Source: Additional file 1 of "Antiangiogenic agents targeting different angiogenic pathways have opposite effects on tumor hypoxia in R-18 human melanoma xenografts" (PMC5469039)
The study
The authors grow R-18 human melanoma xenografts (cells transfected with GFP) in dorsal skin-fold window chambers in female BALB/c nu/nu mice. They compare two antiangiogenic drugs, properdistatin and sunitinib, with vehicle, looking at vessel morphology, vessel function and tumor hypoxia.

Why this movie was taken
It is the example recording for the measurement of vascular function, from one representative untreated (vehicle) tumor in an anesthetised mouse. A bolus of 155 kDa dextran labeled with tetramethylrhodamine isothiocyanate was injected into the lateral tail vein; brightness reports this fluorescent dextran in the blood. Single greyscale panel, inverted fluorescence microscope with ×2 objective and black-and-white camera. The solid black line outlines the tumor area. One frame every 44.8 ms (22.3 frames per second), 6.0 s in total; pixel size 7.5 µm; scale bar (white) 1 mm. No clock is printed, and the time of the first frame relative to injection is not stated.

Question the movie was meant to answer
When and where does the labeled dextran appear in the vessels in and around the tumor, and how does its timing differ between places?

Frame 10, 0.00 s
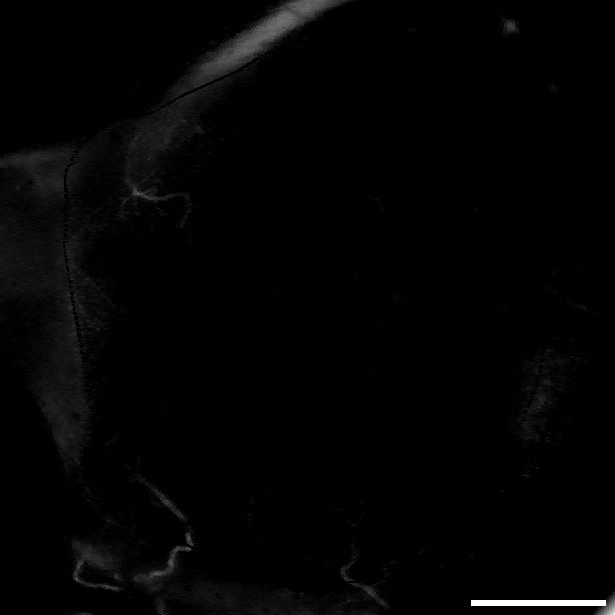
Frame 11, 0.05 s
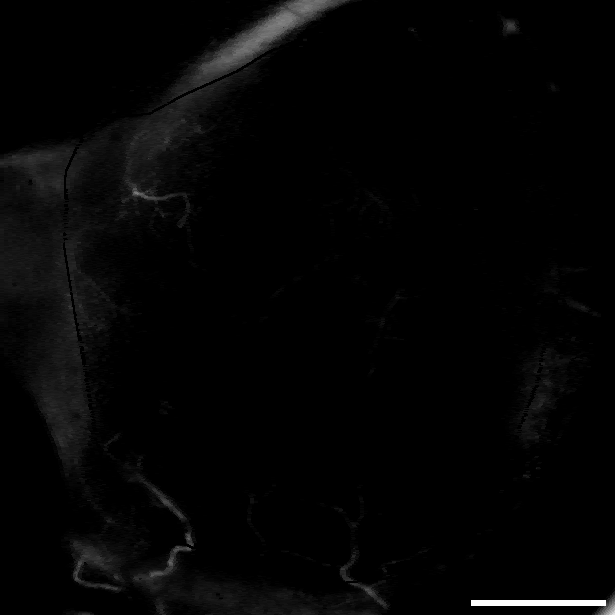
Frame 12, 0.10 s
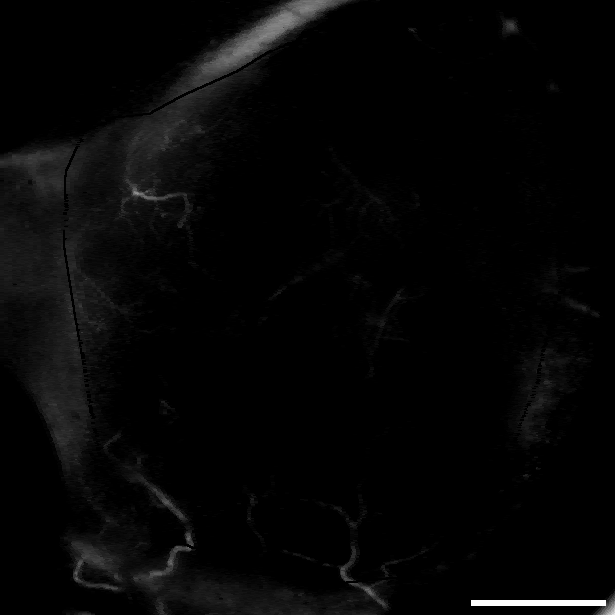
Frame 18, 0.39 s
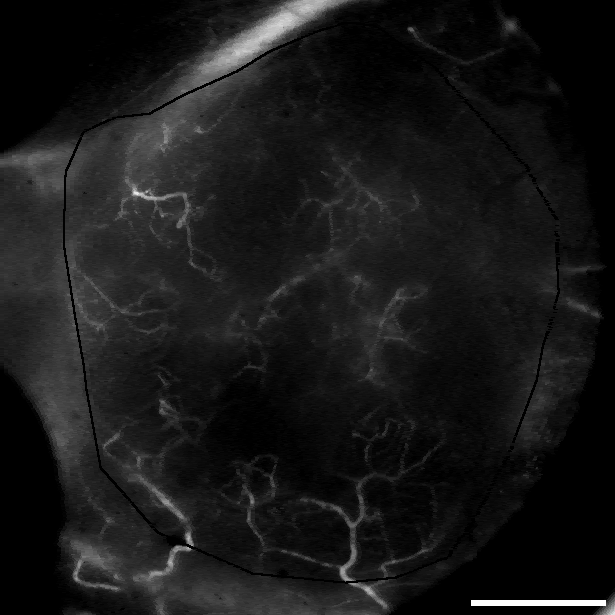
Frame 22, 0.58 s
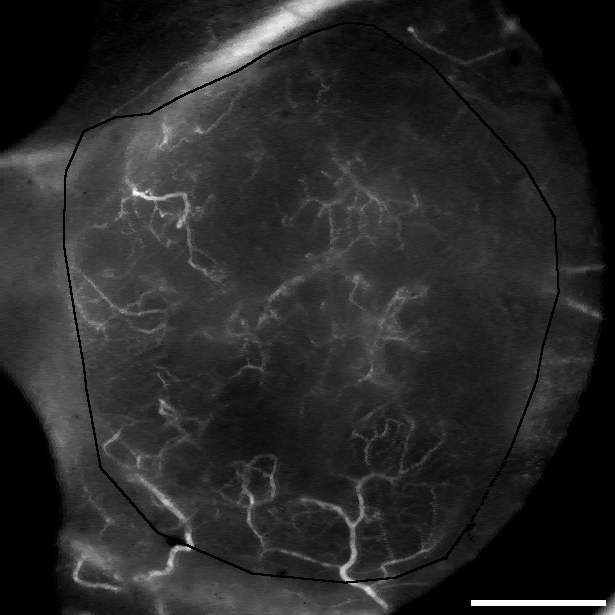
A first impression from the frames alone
Two arterioles peak at about the same time, but their neighboring veins peak about a second apart. Seen, using the peak delays already in the summary: the inner arteriole and the forked trunk both peak roughly 0.5 s after the border artery. The first vein peaks at 0.9–1.3 s and the broad winding vein at 1.8–2.2 s. The implied local artery-to-vein peak lag is therefore about 0.4–0.8 s in one territory and 1.3–1.7 s in the other. Inference: local capillary path length and resistance, more than supply timing, would set transit there. Being next to an early arteriole does not guarantee fast perfusion. A supply time referenced to one artery would blend these two components.

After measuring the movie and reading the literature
Two early arteries, two veins one second apart
In one tumor, two small arteries fill with dye at almost the same moment, yet the large vein beside one of them peaks about a second later than the veins near the other; late arrival of arterial dye does not explain this, but where on the way the extra second is spent could not be settled.

In this one tumor the dye bolus reaches two arterial inlets together. After removing local tissue light, the inner marginal arteriole and the forked trunk peak at 1.12 and 1.08 s. Their neighboring veins do not agree. The winding vein's half-rise follows its arteriole by 2.07 s (95% range 2.01-2.14); four of four southern vein segments follow the trunk by 0.92-1.12 s. In raw brightness the peaks are 1.3-1.5 s for the arterioles, 2.15-2.4 s for the first vein and 3.1-3.2 s for the winding vein, with the border artery near 1.0 s. The first reader's delays are right. Clipping, background choice and frame faults do not explain the gap.

What does it mean? The negative half of the inference holds: the two arterioles receive dye together, so arterial arrival does not set the difference, and an early arteriole does not guarantee an early neighboring vein. The positive half, longer or more resistant capillaries in that territory, is untested. No flow, depth or red-cell data exist here.

The pairing is real but incomplete. The arteriole ends in a capillary tuft, from which a tributary appears to rise to the winding vein. That tributary holds only about a third of the extra half-rise delay (0.26-0.34, range 0.12-0.49). The vein has other branches: four measured ones half-rise 0.88 to 1.78 s after the arteriole, and one fills from another vessel.

I therefore tested whether late branches simply mix into the trunk. They do not suffice: the trunk is later than all four, and a mixture fits only with nearly a second of added lag. Either still later branches went unmeasured, flow is slow in between, or tissue light makes the thin tributaries look early. A separate, weakly constrained delay fit places the middle of the near tributary close to the trunk, which also goes against mixing. Where the second is lost stays open.

The source paper plots the contrast in its supply-time map of this movie (Fig. 3a) but does not describe it, and analyses only tumor medians and histograms. The same group had already tied supply-time spread to arteriole-to-venule passage through the capillary network, between tumors (PMC3386940). What is left is a single example of a known kind, with the caution that a collecting vein's supply time need not describe the arteriole beside it. No repeat is possible.

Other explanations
R1, slow capillaries of the arteriole's own bed (the reader's view). For: visible tuft; left tributary half-rise 1.31 s against 0.92-1.12 s in the south; the delay fit gives the left tributary's middle part 2.4-3.2 s, near the trunk's own 2.75-2.95 s, which speaks against a late jump at the confluence. Against: only 0.26-0.34 of the half-rise excess is present in that tributary, and the fit is poorly constrained. 0.3 as main cause.
R2, convergence of late branches. For: 0.9 s spread over 4 branches; the left-tributary path's half-rise steps from 1.73 to 2.30 s at the confluence. Against: trunk later than all 4 branches, zero-lag mixture fails. Needs unseen later branches. 0.45 as contributor.
R3, tributary curves biased early by tissue light, tuft or a short early loop. For: an early pedestal of about 20% in the left tributary. Against: subtracting an arteriole-shaped part moved its half-rise only to 1.76 s. It would shift R2 towards R1, not remove the gap. 0.4 as contributor.
R4, different or later feed. For: one of 4 branches fills from another vessel; sources of two others unresolved. Against: that branch is the earliest, not the latest. 0.3 as contributor, 0.1 as sole cause.
R5, slow trunk flow. For: a mixture needs added lag. Against: trunk peak moves only about 0.2 s over its last 0.8 mm, with broad plateaus. 0.15.
R6, saturation, display scaling, scattered light as cause of the whole gap. Against: subtraction does not remove it, 3 of 3 annuli. Below 0.05.
R7, the southern vein is not the trunk's own drain. Partly true: a lower-left arteriole borders it. Measured from that arteriole the lag is still 1.1-1.3 s half-rise.

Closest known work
Nearest: PMC3386940 (opened in passages). Same assay and R-18 line. It says high BST variance means a long arteriole-to-venule passage, set by path length, arterial velocity and the velocity fall through the capillary network; arteriole velocity is up to 6-fold venule velocity. This is the reader's mechanism, tested between tumors. Left as new: only two paired artery-vein lags inside one tumor, with one vein's branches timed separately.
PMC8426228 (opened in passages): arteriole, capillary and venule curves and a gradient along a venule in an R-18 tumor, venules last. Its figure could not be viewed; whether it is the same movie is unknown. No territory comparison in the passages read.
PMC5363551 (opened in passages): times arterioles and venules separately and assigns slow venous arrival to the capillary network, by treatment.
PMC3489843 (opened in passages): same BST definition.
Gaustad 2009 (Neoplasia) on supplying-artery morphology: seen only as a reference, not found by search.

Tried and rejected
Simple mixing of the 4 measured branches: failed. The trunk as the left tributary plus lag and dispersion: residual 0.44-0.57 at 0.8-0.9 s lag, worse than the four-branch lagged mixture (0.23-0.26), but that has more free weights. The gamma delay fit: south 1.6-2.1 s, winding trunk 2.75-3.2 s, but collinear with background (tuft 0.94-1.02 s with sd 1.4-2.2 s; middle tributary 5.4-7.1 s, not credible), so not relied on; it also puts the left tributary's middle part near the trunk. The peak jump at the confluence (3.00 to 3.81 s) is not relied on because trunk plateaus span 2.9-4.0 s. Centroids were rejected because the movie ends before veins wash out. The first border-artery line ran off the vessel core and was replaced by a check.

